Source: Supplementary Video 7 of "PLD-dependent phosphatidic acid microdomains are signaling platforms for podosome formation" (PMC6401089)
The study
The authors use isoform-selective inhibitors of phospholipase D (PLD1 or PLD2), which makes the lipid phosphatidic acid (PA), and fluorescence microscopy to study podosomes, adhesive structures with an actin-rich core, in primary human monocyte-derived dendritic cells.

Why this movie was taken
To image PA and actin together at the cell's adherent membrane while PLD2 is inhibited. Live TIRF imaging at 37 °C of an adherent dendritic cell expressing GFP-PASS (PA sensor) and LifeAct-iRFP (F-actin, including podosome cores). Three panels of the same field: left, GFP-PASS in grey; middle, actin in grey; right, merge with GFP-PASS green and actin magenta. The lower-left label reads NT (not treated) at the start and PLD2 inh. 5uM after the inhibitor is added; the exact time of addition is not stated. The printed clock runs from 0 to 44 min; the legend gives 2 frames per second, but the file has 339 frames, so roughly 8 s per frame on average. No scale bar is seen in the frames supplied.

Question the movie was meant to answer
What, if anything, happens to the PA sensor signal and to the actin structures when PLD2 inhibitor is added?

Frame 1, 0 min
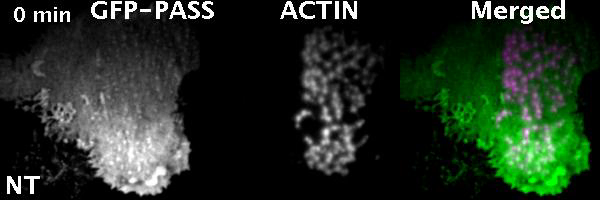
This dendritic cell grips the substrate through podosomes, each a small column of Arp2/3-branched actin ringed by integrins and adaptor proteins, and normally assembled and dismantled over minutes. PLD2 hydrolyses phosphatidylcholine to PA, a membrane lipid that in other systems stimulates PIP5-kinase and so PI(4,5)P2 production, a plausible route to WASP-driven actin assembly. GFP-PASS, a PA-binding domain fused to GFP, reports where PA is available at the membrane, although Spo20-based sensors of this kind also respond somewhat to phosphoinositides (PMC12419160). Blocking PLD2 will test whether this enzyme maintains that PA, and whether the podosomes depend on it.

Before treatment, the cell carries a dense podosome field: LifeAct marks roughly 80 closely packed puncta, some merging into chains, with a few short curved or rod-like actin structures at the flanks of the cluster. GFP-PASS is organised on two scales. Across the cell it is polarised, strongest at one rounded end, brightest in patches near that edge, and fading elsewhere. Locally, most cores sit on a small PASS maximum, on average about 10 to 15% above the membrane around them, in PASS-rich and PASS-poor regions alike. A core therefore does not need high overall PASS, but it usually has a local excess, either PA enriched at the podosome or membrane pressed closer to the glass there. The PASS-rich end could be front or rear: one frame cannot show direction, and in migrating HeLa cells PA is higher at the trailing edge (PMC4099201).

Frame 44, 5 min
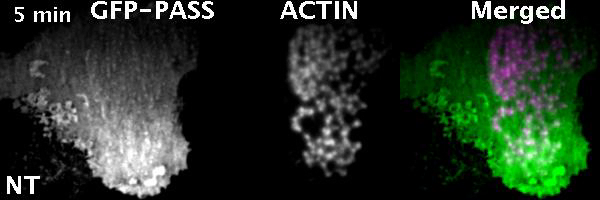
The untreated cell keeps rebuilding its podosome field without losing it, which sets the baseline for judging the drug. Over five minutes, the paired chains in the middle of the cluster loosen, pass through a brief ring-like arrangement, and give way to more discrete cores. In the PA-poor part of the cell, the cluster's margin creeps toward the broad, sparsely occupied flank and packs densely there, while cores on the opposite side thin out. Probably new cores form or split off on one side as others disassemble, with actomyosin links between neighbours helping to shift them. These frames cannot separate turnover from sliding.

The curved flank structure persists but now looks beaded, so it is better read as a chain of podosomes bordering a core-free gap than as a separate rod.

GFP-PASS stays strongest at the same rounded end, so PA availability appears polarised at steady state while the actin beneath it rearranges. Small PASS-positive rosettes along the cell's flank become more numerous, perhaps as membrane folds or fine protrusions.

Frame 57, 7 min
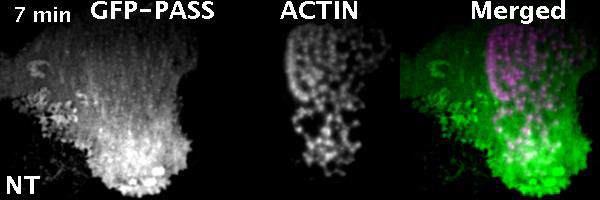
Still untreated, the cell condenses the margin of its PA-poor podosome cluster into a nearly continuous curved band. The crowded cores along that edge gradually align and brighten relative to their neighbours, while the band bows slightly toward the broad flank and actin thins just behind it, leaving gaps before an inner clump of cores. This outward shift supports the earlier reading of an advancing margin. Probably new cores assemble or split off at the outer edge while older ones dissolve behind, as in the expanding podosome rings of osteoclasts, although sliding and merging of existing cores could contribute. Closely spaced cores may simply be unresolved within the band.

The chain around the core-free gap lasts but becomes more broken, so neighbouring groups of podosomes remodel differently. GFP-PASS keeps its polarity and shows no matching band, so this reorganisation needs no obvious local rise in sensor-accessible PA. The flank rosettes become less distinct, merging into an irregular fringe.

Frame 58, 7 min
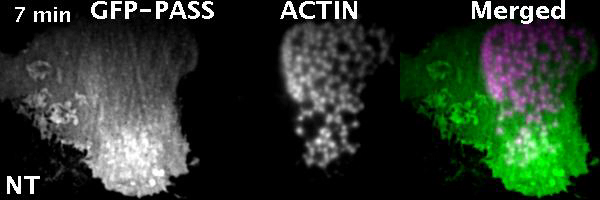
The untreated cell's podosome field jumps between two consecutive frames, so this step spans a break in the recording and hides some unrecorded remodelling. The printed clock runs straight through, but the cluster's margin lies as far ahead as about two minutes of its earlier advance would carry it, and too many cores have changed for one frame interval. The cell has kept doing what it was doing: the cluster reaches further toward the broad flank, the curved band is broader, and discrete, more evenly spaced cores occupy much of the zone that had thinned behind it. New cores probably formed or split from crowded ones there, with actomyosin links setting their spacing, but how they got there was not filmed. LifeAct is also about 30% stronger across the field, which makes the sparse cores on the far side easier to see, so part of the apparent spreading may come from focus or imaging settings.

At the PA-rich end, the podosome group ends further from the rounded tip, although the core-free gap above it persists. GFP-PASS keeps its polarity, but the patches near the tip are weaker while the rest of the membrane is level or slightly brighter. A break in filming alone can therefore shift both signals in an untreated cell, and only changes that develop within a continuous stretch can safely be credited to a treatment.

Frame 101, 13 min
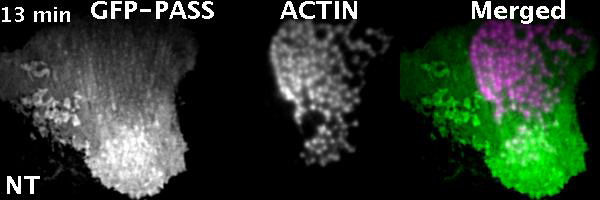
Still untreated, the cell now shifts its PA-poor podosome cluster rather than only spreading it. The margin keeps advancing toward the broad flank and cores crowd behind it, while the opposite side thins into sparse chains around widening core-free spaces. Assembly or splitting probably outpaces loss at the front and lags at the rear, though sliding could add to the shift.

Near the PA-rich end, cores first converge into a bright corner of the margin, with actin briefly aligned in rows leading to it. By 11 to 12 min, actin joins this corner to formerly separate cores beside the gap, making a nearly continuous strand along one side of it. Actomyosin tension may be pulling neighbours together, or new cores may be filling the spaces.

At the rounded tip, the PASS-bright patches disappear at about 10 to 11 min as the ragged edge smooths, probably because folds or small protrusions flatten or are withdrawn. GFP-PASS polarity persists, so losing patches is also part of the baseline.

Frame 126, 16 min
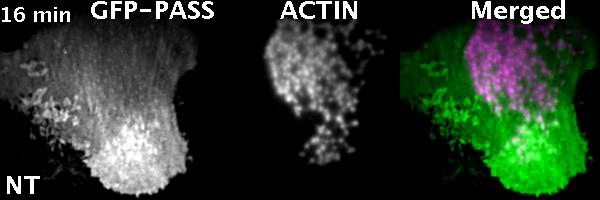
Still untreated, the cell takes apart one of the links it had just built, so actin connections between podosome groups last only minutes. The strand beside the core-free gap shortens and fades until the gap opens onto the broad flank, leaving the PA-rich group joined to the main cluster mainly by cores on the opposite side. The bright corner of the margin also breaks up, first into a few distinct spots and then into ordinary-looking cores, as small voids open behind it. Probably cores there disassemble faster than they are replaced, or the tension that crowded them relaxes and they spread apart.

Farther along, the margin still edges toward the broad flank while the sparse chains on the other side dim and break up, continuing the cluster's shift.

GFP-PASS stays concentrated over and around the PA-rich group, with no matching loss beside the gap. Local podosome loss can therefore occur without a visible drop in sensor signal, and should not by itself be credited to PLD2 inhibition later.

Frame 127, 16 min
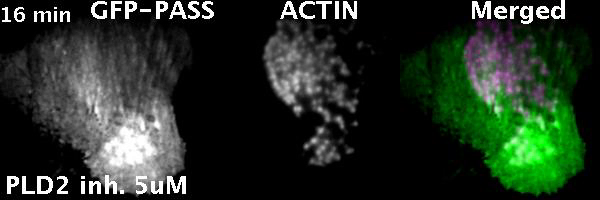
The dendritic cell reappears under the inhibitor label after another break in the recording, so the change between these two frames cannot be timed or split between drug, fluid addition and imaging. The podosome layout largely survives it: the main cluster, the gap and the PA-rich group keep their arrangement, and about 86 of roughly 100 detectable cores remain. LifeAct is about 30% weaker over the field, and the sparse chains opposite the advancing margin have nearly gone. They were already fading before treatment, and the earlier untreated break also shifted LifeAct by about 30%, in the opposite direction, so neither change yet shows dependence on PLD2.

GFP-PASS does not fall everywhere. The PASS-positive rosettes along the flank are gone, leaving a dimmer, more even membrane, and faint PASS-positive trails on the glass beyond the edge vanish with them. Losing both at once suggests a change of focus or illumination depth at least as much as folds flattening. The signal also drops at the rounded tip but rises over the main cluster, and is so strong over the PA-rich podosome group that it reaches the top of the display range, with bright streaks and small dark holes nearby. PA from PLD1 or diacylglycerol kinases could persist there, or the membrane may now lie closer to the glass. This is not yet evidence of PA loss.

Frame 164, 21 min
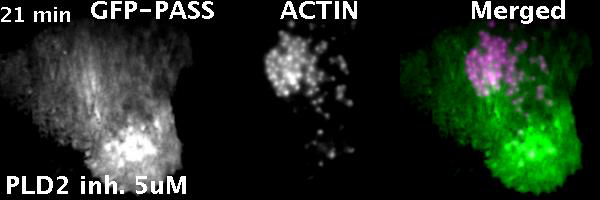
With PLD2 inhibited, the cell loses podosomes at several sites while gaining almost none, unlike the balanced turnover before treatment. Detectable cores fall from about 86 to 60 within this continuous stretch. The PA-rich group loses about half its cores from about 17 min, and most of the rest are faint. The links toward the main cluster break into single spots, and the separate cores by its lower corner dim and disappear in place, which argues for disassembly rather than sliding. The main cluster's margin, which had advanced throughout the untreated period at a slowing pace, now stands still, and the cluster is trimmed back from its other sides to a compact patch. The survivors brighten after about 19 min, perhaps because freed actin feeds fewer cores or focus improves. The only clear newcomer away from the cluster is one faint spot near the rounded end.

GFP-PASS stays highest where podosomes are vanishing; its bright patch shrinks and dims modestly, though it is near the display limit and a larger fall could be hidden. At individual cores, the picture differs. The small local PASS excess at a core is gone on average where the core has been lost, but persists where the core survives. Broad PASS signal therefore does not protect a podosome, while local PASS goes with the core, either because core-associated PA is lost with it or because the membrane there no longer presses on the glass. The broader loss fits PLD2 dependence, but one cell without a vehicle control cannot prove it.

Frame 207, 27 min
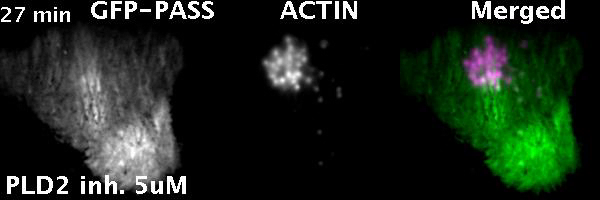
With PLD2 still inhibited, the cell keeps dismantling podosomes without effective replacement, and now the main cluster itself shrinks: detectable cores fall from about 60 to 27. Isolated cores go first, fading where they stand until only a few spots remain, and the faint newcomer near the rounded end is lost as well. The cluster then erodes mainly from the side facing those lost cores, while its formerly advancing margin stays put. This favours failed renewal over sliding: each core probably turns over, but few new ones form. Some inner cores stay bright until about 26 min, perhaps because neighbours or a larger actin share stabilise them.

GFP-PASS weakens in two steps that should be read differently. Until about 25 min the signal declines slowly and only around the PA-rich end, by about 5 to 10%, while the rest of the membrane holds level; bleaching would not choose one region, so this fits a small local fall in PA or membrane rearranging where podosomes have gone. Between about 25 and 27 min, PASS then drops by roughly a tenth over the whole membrane while LifeAct dims and blurs, which is more likely focus. The rounded end still leads. Where cores of the main cluster vanish, the local PASS excess fades with them, while surviving cores keep theirs. Streaks and dark slits persist in core-free membrane, probably folds or uneven contact with the glass.

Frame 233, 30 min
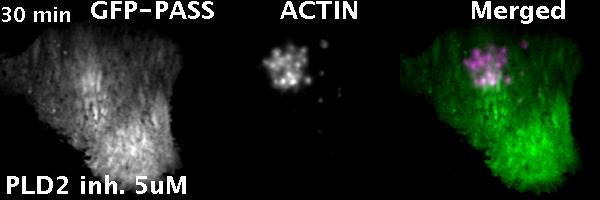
With PLD2 still inhibited, the cell loses podosomes more slowly but still shows no clear replacement. The scattered cores toward the PA-rich end fade in place until the farthest are nearly gone. The main cluster now erodes at its end farthest from the rounded tip, where the outermost core dims from about 28 min, and small gaps open between the remaining cores. This again fits ongoing disassembly with failed renewal. One isolated core beside the cluster persists throughout, so isolation alone does not doom a podosome, refining the earlier idea that neighbours stabilise the survivors.

The cores at the cluster edge facing the PA-rich end stay bright where PASS-positive streaks reach them, and surviving cores in general keep a local PASS excess of about 10%. A residual PA pool might help sustain them, but closer membrane contact would raise both TIRF signals there.

GFP-PASS dims a little further at the rounded end, yet it holds level over most of the membrane and rises slightly between that end and the cluster. Bleaching would lower all of these together, so this looks like a gentle redistribution, and PLD2 inhibition has not abolished sensor-accessible PA. The broad flank narrows slightly, perhaps as adhesion weakens.

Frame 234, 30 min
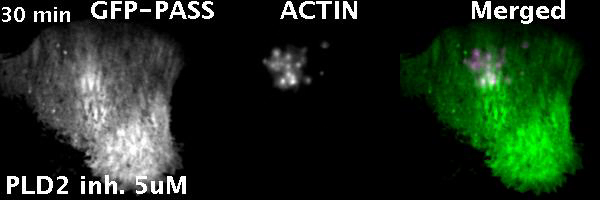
The cell's recording breaks a third time here, so signal levels on the two sides cannot be compared directly. GFP-PASS is brighter over nearly the whole adherent membrane, by under a tenth at the rounded tip but by about 30% or more in the dimmer regions, while LifeAct over the remaining cluster is about a third weaker. A real rebound in PA is possible, through PLD1 or diacylglycerol kinases, but a step this abrupt, strongest where the membrane was darkest, is more likely a refocus or a change of illumination depth. Podosome cores rise above the membrane, so such a shift could dim them as PASS brightens.

The podosome layout broadly holds, though about 15 cores are detectable where there were about 21. Cores at the cluster edge facing the PA-rich end remain the brightest, against PASS streaks, whereas neighbours farther in dim more. The faintest scattered cores drop out of view; they may have disassembled during the break or fallen below detection, so they cannot be counted either way. The isolated core beside the cluster is still there, though fainter. Neither a recovery of PA nor a sudden loss of podosomes should be read from this step.

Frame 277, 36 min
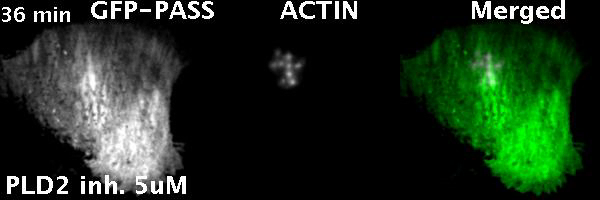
With PLD2 still inhibited, the cell keeps losing podosomes without visible replacement. The isolated cores disappear first, including the one beside the cluster, which is gone by about 33 min, so its earlier survival was only a delay. The main cluster then loses cores at its outer side and thins to a small branched group of about nine. This loss is gradual and differs between cores, so it fits continued disassembly with failed renewal better than another focus step, although LifeAct bleaching or focus drift may add to the overall dimming.

GFP-PASS does not fall in parallel. It holds steady and becomes more even at the rounded end, while it rises by about a fifth in the membrane between that end and the cluster, where podosomes have already gone. The streaks reaching the cluster condense into a tapered one, yet cores there also dim. Broad sensor-accessible PA therefore does not bring podosomes back or visibly preserve them. The few survivors still sit on local PASS maxima, so a small PA pool at the core may matter more than the bulk, but this signal could equally follow the core's own contact with the glass. PLD1 or diacylglycerol kinases may supply the rest: in macrophages, a Spo20 sensor still marked phagosomes when all PLD activity was removed (PMC3557251).

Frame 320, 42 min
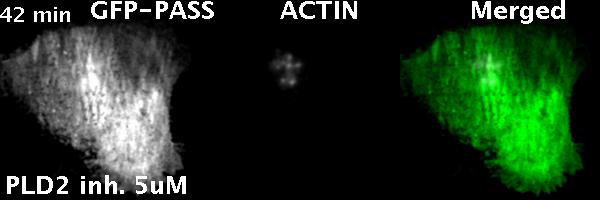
The cell's last podosomes weaken but hold their places, so under PLD2 inhibition loss is now slow and still without visible replacement. LifeAct fades gradually across the small branched group. The core joining its upper row to the lower pair fades more than its neighbours, nearly separating the two. That unevenness suggests real disassembly, probably cores losing actin faster than they rebuild it, although bleaching or slight focus drift could explain much of the shared dimming.

GFP-PASS moves the opposite way. It strengthens by about a quarter between the rounded end and the surviving cores, and over the cluster's surroundings, while the tip's outer margin dims and a dark void becomes clearer near the adjoining edge. PA accessible to the sensor may be redistributing inward, supplied by PLD1 or diacylglycerol kinases, or this membrane may be settling closer to the glass. Either way, the strengthened signal, even beside the remaining cores, brings no new podosomes. This supports the earlier view that bulk PASS signal does not predict podosome survival. It does not measure recovery of PA, because PASS also climbs steadily in an untreated cell in a companion movie.

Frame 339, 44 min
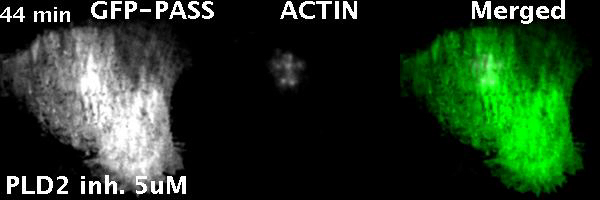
The cell ends the movie with a small remnant of its podosome field. The surviving cores hold their positions over the last two minutes without clear further loss, and no new cores appear elsewhere. The upper row and lower pair stay linked by faint, diffuse actin, so the near-separation noted earlier has not progressed and may partly have been focus. LifeAct over the remnant even brightens by about a third, but as a haze that softens the cores, so it is not renewed assembly. These survivors are probably either unusually stable or still renewed in place with residual PA or PLD2 activity; the frames cannot tell which.

GFP-PASS brightens modestly over nearly all the adherent membrane, while the streaks below the cores and the dark void persist. Because both signals rise together and lose fine detail, focus drift or illumination depth explains this at least as well as more PA from PLD1 or diacylglycerol kinases.

About 28 minutes after the inhibitor label appears, podosomes have largely failed to recover although PASS remains strong. That fits a need for PLD2 activity or a local PA pool rather than bulk PA, but without a vehicle control or washout, this cell cannot prove it.

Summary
Podosomes anchor this dendritic cell through branched-actin cores that must be continually rebuilt, while PLD2 supplies some of the membrane's PA. Before treatment (0 to about 16 min), the cell rearranges a dense field of roughly 80 to 110 detectable cores without losing it. The cluster in PA-poor membrane condenses a curved margin at about 7 min and advances toward the broad flank, while links to the PA-rich group form and break. GFP-PASS stays polarised toward the rounded end, and most cores also carry a small local PASS excess of about 10 to 15%.

After the inhibitor label appears at about 16 min, the cluster's advance stops and podosomes disappear with almost no replacement. Cores number about 60 at 21 min, 27 at 27 min and 21 at 30 min, and about nine remain at 36 min, persisting to the end as a dim remnant. Many fade in place, so assembly probably no longer keeps up with disassembly. In the main cluster, the local PASS excess fades with each lost core. Bulk GFP-PASS declines slightly around the PA-rich end and ends strong and broader. PLD1 or diacylglycerol kinases may supply the remaining PA.

The recording has three breaks, at about 7, 16 and 30 min, that the clock does not show. Both signals jump at each, including the untreated one, so levels can be compared only within the stretches between them.

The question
The movie answers partly. For actin the change is clear, because most of the loss happens within continuous stretches after the label. The untreated cell also lost cores locally, but its total stayed level or rose. Bleaching may dim LifeAct but would not remove neighbouring cores unequally, and it did not shrink this cell's field before treatment. Companion movies support the reading: a PLD2-inhibited cell loses its bright podosomes within a few minutes, while a PLD1-inhibited cell with the same sensors keeps about 80 cores to the end of its movie.

For PA, the sensor shows no sustained global loss, and its slow late rise is not recovery, since PASS also climbs in an untreated companion cell. The steps at the breaks, display limits over the brightest patch and possible changes in membrane contact prevent a firm reading of PA level. One cell without a matched vehicle or washout cannot prove that PLD2 inhibition caused the loss.

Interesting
PASS and podosomes part company at large scale but travel together at small scale. Broad PASS stays high where cores vanish, yet surviving cores keep their local excess and lost ones in the main cluster do not. Core-associated PA might sustain the podosome, or the membrane might simply press on the glass where a core stands. The association is clear, but its cause and order are not. A neutral membrane marker and a PA-binding-dead PASS mutant in the same cell would separate them.

Podosomes in the most PASS-rich membrane go faster than those in the main cluster: about half are lost by 21 min, against about a quarter. They might turn over faster or rely more on PLD2-made PA. The order is fairly clear here, but the cause is uncertain. Core lifetimes could be measured across many cells with vehicle, PLD1 and PLD2 inhibitors.

The cell stays broadly spread after losing most podosomes, with only modest changes in outline. Other integrin adhesions may hold it down. I am confident that spreading persists, but not why. Imaging vinculin and integrins, or interference reflection, during inhibition would test this.

